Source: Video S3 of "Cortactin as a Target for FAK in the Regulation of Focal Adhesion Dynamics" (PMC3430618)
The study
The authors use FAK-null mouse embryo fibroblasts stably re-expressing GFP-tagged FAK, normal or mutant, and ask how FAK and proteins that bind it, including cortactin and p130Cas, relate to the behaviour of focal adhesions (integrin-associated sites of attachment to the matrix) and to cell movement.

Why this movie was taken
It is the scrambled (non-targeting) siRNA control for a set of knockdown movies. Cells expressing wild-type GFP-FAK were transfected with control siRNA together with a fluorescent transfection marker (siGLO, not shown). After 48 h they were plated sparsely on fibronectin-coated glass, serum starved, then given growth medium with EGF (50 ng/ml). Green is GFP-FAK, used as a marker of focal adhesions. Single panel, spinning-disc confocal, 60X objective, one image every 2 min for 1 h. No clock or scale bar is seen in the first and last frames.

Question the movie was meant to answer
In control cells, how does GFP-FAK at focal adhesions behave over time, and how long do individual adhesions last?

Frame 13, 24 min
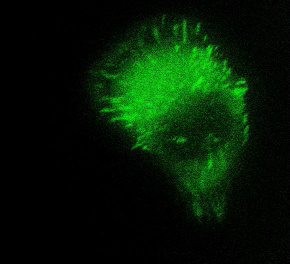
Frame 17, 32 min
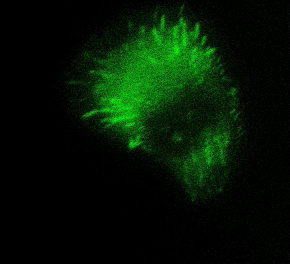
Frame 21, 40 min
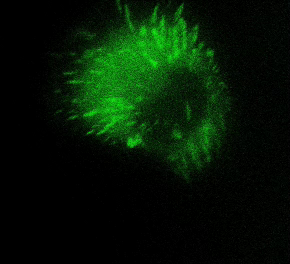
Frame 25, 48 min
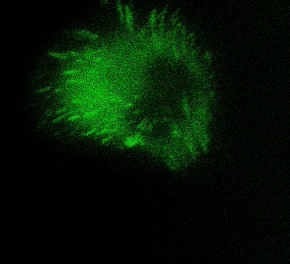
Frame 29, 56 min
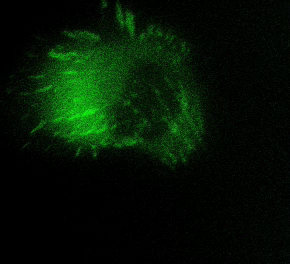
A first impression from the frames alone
Adhesions lose FAK as the border of the nuclear zone reaches them. Three losses that the notes treat separately share a setting. The prominent old wedge fades at 28-32 min as the border of the dim zone arrives. The re-brightened first-generation spot fades at 42-46 min beside that border. The thick second-generation row loses FAK at 42-48 min as the zone closes on it. These adhesions differ in birth time, so arrival of the nucleus or perinuclear region may time release as well as age does. Microtubules and endocytic traffic are known to promote focal adhesion disassembly, and a perinuclear microtubule array could deliver them; that link is a guess. Some FAK streaks persist or grow inside the zone, so arrival is not sufficient. Loss of overlying haze and ageing are rival explanations.

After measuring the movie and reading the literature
Adhesions fade mainly along a retreating cell margin
In one crawling fibroblast, three prominent groups of attachment sites really do lose their FAK signal, but mostly while the nucleus is standing still or moving away, and in two of the three the cell's outer edge pulls back across them.

A control fibroblast crawls up and then left, making successive generations of FAK-marked adhesions. The first reader proposed that adhesions of different ages lose FAK because the dim, probably nuclear, zone reaches them.

The losses are real in 3 of 3 named groups after local background subtraction: the old rim wedge over 24-34 min, the first-generation spot over 40-52 min, and about two thirds of the second-generation row over 40-52 min. Bleaching and display steps exist but are slow or field-wide.

The timing does not support nuclear arrival as their shared cause. The zone is 10 px from the wedge when loss begins, then withdraws; a neighbouring band lay inside the zone for about 6 min without loss. It recedes from 18 to 36 px while the spot fades, and stands 41-45 px from the row, although it does near the row's inner ends (24 to 16 px). The outer edge crosses 2 of 3, the wedge and the spot. The row is less clear: its first 23% of loss precedes measured edge movement, and it touches the image border.

Across all patches, loss was 0.65 under fast edge withdrawal and 0.09 where the edge advanced; old adhesions far from the zone were lost more often (0.90) than near it (0.60) under the same withdrawal. Retracting edges carried more loss in 3 of 3 other movies with a tight detector, but the regression was null in the p130Cas movie, and haze change correlated with loss more strongly than edge change. The edge comes from the FAK channel itself, so this link is partly circular, and cause cannot be separated from consequence.

A weaker near-nucleus effect was tested separately. A broad detector suggested it in several cells, but a haze-only placebo invents patches with that detector. A tight detector kept an excess in this movie (0.30 [0.11,0.56]), not in wild type (-0.05) or cortactin-3YE (0.02), and was inconclusive in p130Cas knockdown (0.22 [-0.08,0.49]). The 0-15 versus 15-30 px contrast for persistent tracks leaned the reader's way in all 4 movies, yet loss rose again at 30-50 px in two. One interior streak near (200,80) does vanish as the border arrives. Streaks are also seen beneath nuclei in other movies.

Figure 4D shows this cell, and 4C its condition's lifetimes, with no nuclear analysis found. Release at the protrusion base and retracting rear is established. The finding is mostly ordinary turnover in a repolarising cell; the nuclear link is not supported for the named adhesions and remains a small possibility for interior ones.

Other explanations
(a) Nuclear/perinuclear arrival times release. For: the streak at (200,80); inner row; wide-detector old patches with a stable edge 0.30 lost at 0-15 px (7 tracks) against 0.10-0.12 at 15-80 px; tight detector, adhesions ahead of the zone, stable edge, tracked at least 4 min, 0-15 versus 15-30 px: main 0.41/0.24, WT 0.26/0.03, 3YE 0.30/0.19, p130Cas 0.43/0.07 (3-21 times tens of observations; 8-21 tracks each); approaching versus receding zone 0.41/0.35, 0.19/0.11, 0.35/0.21, 0.38/0.18. So the direction favours it in 4 of 4. Against: at 30-50 px the loss is as high again in WT (0.28) and 3YE (0.42), so no consistent fall with distance; 0-15 versus 15-50 px CI excludes 0 only in the main movie; the spot fades as the border recedes, the outer row with it static, and the wedge band sat inside the zone for about 6 min without loss. About 0.15 for the named cases.
(b) Haze/detector artefact. A haze-only placebo of this movie gives 456 false patches with the wide detector, 12 just ahead of the zone, 58% 'lost'; 23 and 0 with the tight one. Likely for much of the wide-detector signal; unlikely for the three large named structures.
(c) Age. Coefficient -0.24; but old, stable-edge patches 15-80 px away lose only 0.10-0.12. Contributory, about 0.3.
(d) Bleaching/display. Slow or field-wide; upper-left adhesions persist over the same frames, although they are younger and so not age-matched. Under 0.05.
(e) Microtubule or endocytic delivery: no marker, untestable here.

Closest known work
PMC3136503 (opened; nearest): tracked paxillin and FAK in NIH 3T3; states that adhesions are disassembled at the base of the protrusion or dismantled in the retracting tail; deaths lie on average 9.5 um from the edge; no obvious effect of location on disassembly rate. Same: both release settings. Differs: only edge distance, no nucleus. What is left as new here: only the untested nucleus-distance comparison, which came out largely negative.
PMC7463699 (opened): introduction says rear retraction is accompanied by adhesion sliding followed by disassembly. Differs: quantitative phase imaging of Rat2 cells.
PMC6686007 (opened): adhesions at protrusive edges are more dynamic than at retracting edges, which runs against a simple reading of faster loss at a retracting margin; it measures dynamics, not loss as the edge passes.
PMC11217342 (abstract only): microtubule/KANK1 targeting leads to sliding and disassembly.
PMC6053249 (abstract only): mature adhesions disassemble at the rear.
Searches on nucleus-dependent release showed no direct match in titles and openings.

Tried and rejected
1. Wide-background detector gave raised loss ahead of the nucleus in this movie, WT (0.30 vs 0.08) and 3YE (0.51 vs 0.07); not used as support because the haze-only placebo yields 456-838 false patches per movie. The edge and age figures of checks come from the same kind of detector; the edge contrast was re-run with the tight one, the age figures were not.
2. Tight detector: 19-92 placebo patches against about 1200-2800 real.
3. Half-maximum contour as dim zone merged with the dim rear; replaced by ellipses.
4. Cortactin-knockdown and RFP-cortactin WT movies viewed only.
5. Not run: cell edge from the RFP-cortactin channel, which would remove the circularity of an edge taken from GFP-FAK; nuclear displacement and microtubule tests are not possible here.
6. Limits: one cell per movie, 2-min sampling, repeated observations of the same tracks, hand-set ellipses, sliding counted as loss.

